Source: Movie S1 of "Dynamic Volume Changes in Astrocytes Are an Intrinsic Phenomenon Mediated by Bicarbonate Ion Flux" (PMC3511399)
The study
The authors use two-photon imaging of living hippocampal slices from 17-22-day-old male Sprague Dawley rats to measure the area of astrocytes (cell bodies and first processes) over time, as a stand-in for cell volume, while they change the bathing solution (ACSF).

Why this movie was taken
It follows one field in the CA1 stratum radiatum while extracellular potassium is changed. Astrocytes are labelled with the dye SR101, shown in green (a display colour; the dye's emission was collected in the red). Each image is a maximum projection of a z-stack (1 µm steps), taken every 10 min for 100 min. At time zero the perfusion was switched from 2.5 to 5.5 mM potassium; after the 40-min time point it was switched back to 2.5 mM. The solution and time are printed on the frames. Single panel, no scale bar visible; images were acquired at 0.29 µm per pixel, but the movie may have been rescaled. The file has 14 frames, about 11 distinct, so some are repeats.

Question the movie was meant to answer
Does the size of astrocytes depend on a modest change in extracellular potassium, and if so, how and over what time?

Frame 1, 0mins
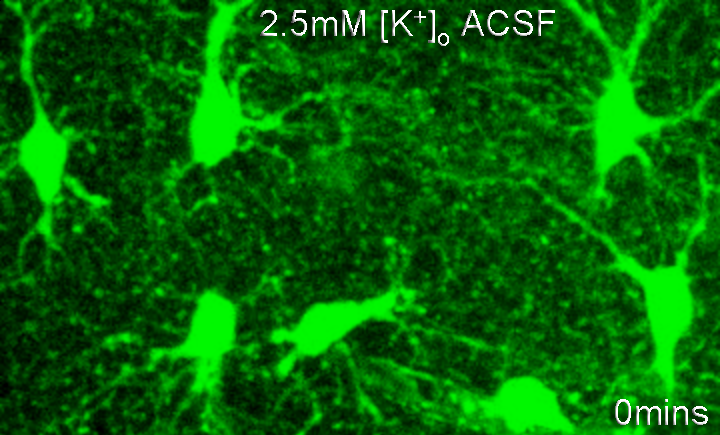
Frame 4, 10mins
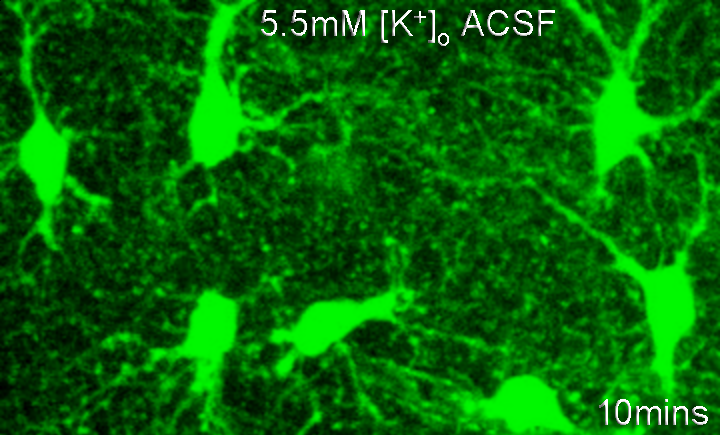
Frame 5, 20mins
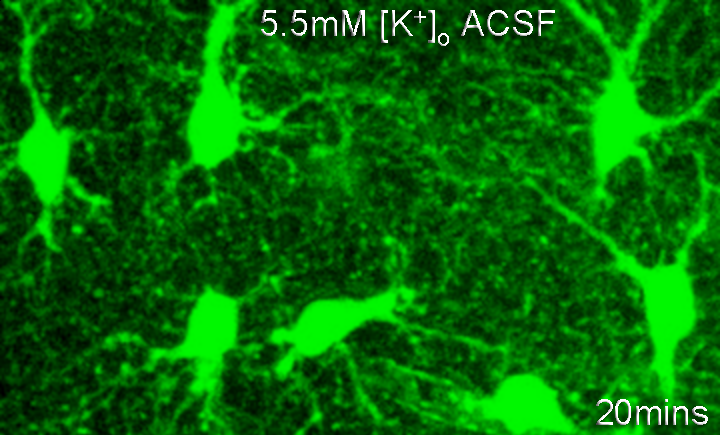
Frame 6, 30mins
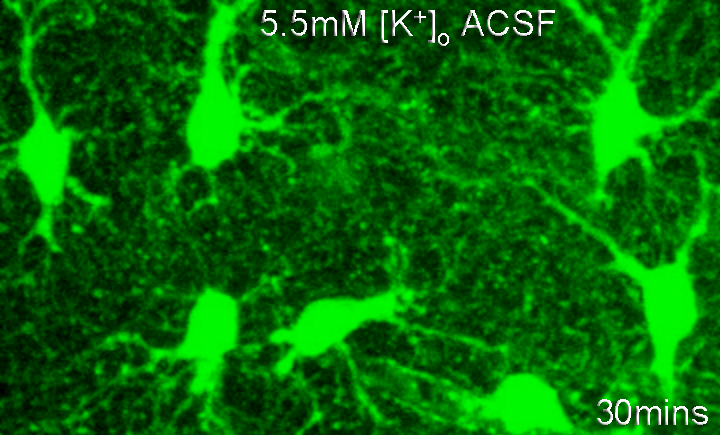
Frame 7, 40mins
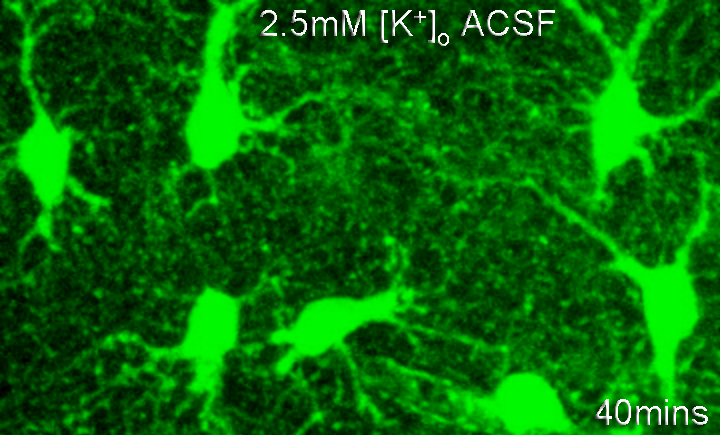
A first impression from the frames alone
Astrocyte somata swell for 40 min in 5.5 mM potassium without volume recovery, then return close to baseline without undershooting. In the frames, summed soma area rises through 40 min (about 15-18% by the notes), with no cell shrinking while potassium is high. On washout it falls to within about 1-2% of the start and stays there at 90 and 100 min. Cells that had lost osmolytes to limit swelling would commonly be expected to fall below baseline when the load is removed. The lack of visible undershoot therefore argues, as inference, that little regulatory osmolyte loss built up and that the somata simply followed a shifted balance of ion uptake and loss. A small undershoot, or one hidden by slow washout, cannot be excluded.

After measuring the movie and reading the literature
Astrocytes swell in mild potassium, then shrink back
In one brain-slice field, all seven astrocyte cell bodies grew (on average about 18% in area) during 40 minutes of slightly raised potassium and shrank to near their starting size over the next hour, but this does not show whether they were shedding solutes to correct their volume.

The deciding tests of the first reader's inference, anion-channel block, fast washout and 3D volume, cannot be run on this movie, and the one I could run came out against it.

Astrocytes take up potassium and bicarbonate when extracellular potassium rises, and water follows. The question is whether the swelling and shrinking here shows that the cells shed little osmolyte in defence of their volume.

What is seen: in one field, 7 of 7 somata swell by 40 min in 5.5 mM potassium and 7 of 7 shrink in the first ten minutes of washout. Mean area rises 6.6, 12.3, 16.3 and 18.5%, then falls to 1.2% at 100 min. Edges move out 2.7 pixels on average and return to 0.14. The somata are saturated, so brightening could mimic growth, and the surround was somewhat brighter at 40 min, but a shifted edge fits better than a gain in all seven. Drift is under a third of a pixel.

What qualifies it: 28 of 840 single-setting steps in high potassium are negative, 13 of them in one cell. That cell, cut by the frame edge, reads 2.8% below start at 100 min although its edge barely moved; two others stay nearly 5% above. Fitted endpoints allow a small undershoot. My muscimol measurement is about twice the paper's mean shrinkage, so percentages are approximate.

What is untested: cause and mechanism. A toy model fits the mean curve to about one point whether no solute or 9 area points' worth is lost by 40 min; where lost solute is regained no dip appears, and where it is not the dip comes mostly after the movie ends. High-loss fits need large assumed drives, so this shows that the inference is not forced, not that loss occurred.

The source paper already plots the rise in 24 cells, shows that it is strongly reduced without bicarbonate or with DIDS or STPP, and captions this movie 'swelling and recovery'. All three figures were opened; none plots washout. The Discussion suggests regulatory anion channels might be engaged. The nearest test elsewhere, mouse cortex stepped from 3 to 6 mM at 34 C, reports volume recovery with inferred chloride loss. Region, species, temperature and compartment differ, so it does not refute the movie.

Verdict: a confirmed, reversible swelling already in the source paper; what this adds is a washout curve for seven cells in one slice. The claim of little osmolyte loss cannot be judged from it.

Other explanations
1. Little regulatory osmolyte loss (first reader). For: no net volume recovery in 40 min and no average undershoot, 7 somata. Against: the toy model fits equally with loss; wild-type mouse cortical astrocytes do recover volume in 6 mM potassium at 34 C. About 30%.
2. Partial loss masked by continued uptake and slow washout. For: swelling slows stepwise (6.6, 5.7, 4.0, 2.3 points); the model allows it. Against: plain equilibration also slows; nothing in the movie demands loss. About 45%; the other 25% is undecided between mixed mechanisms.
3. Brightness or threshold artefact. For: saturation, gain sensitivity, brighter far flank. Against: shift beats gain in 7 of 7 cells, edge steepness roughly constant, neuropil near stable. Under 5%.
4. Drift, focus or tissue expansion. Against: drift at most 0.3 px; distances among 6 of the 7 cells change at most -0.33%. Focus is not independently measured, though edge steepness is roughly stable. Under 5%.
5. A true average undershoot hidden by drift. The paper's 40-min control drifts down 0.9%, so correcting would raise the endpoint (inference to 100 min). Under 10%.

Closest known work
Nearest: PMC3511399 (source, opened): same field, same swelling and recovery. Left as new: only a measured washout curve for one field; the osmolyte inference is not established.
PMC12313003 (opened, passages): nearest test of the inference. Mouse visual cortex, 3 to 6 mM potassium, 34 C, 2-min stacks: about 34% peak rise in process volume fraction, then recovery in wild type with net chloride loss inferred, reduced in Glialcam-null. It excluded cells swelling under 5%. Differs in species, region, temperature and in measuring processes.
PMC9352931 (opened, passages): CA1 astrocyte somata swell in 10.5 mM potassium; the passages read do not test a washout undershoot of volume.
PMC11499153 (opened, passages): mouse astrocytes, 20/50 mM potassium for 20 min, 40-min washout; volume recovers, partly in spinal controls at 50 mM. Much larger load.
PMC11138210 (opened, passages): 50 mM potassium, 20-min washout; much larger load.

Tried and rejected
Pure brightening/threshold artefact. Drift or tissue expansion. A real undershoot in c7: area says -2.8% but the edge moved only -0.1 px and the cell is truncated. A two-threshold edge-width measure was unstable as processes detached and was dropped. Movie S2 as a washout control: it has no washout. Reading the lack of an undershoot as lack of loss: toy model fits both.

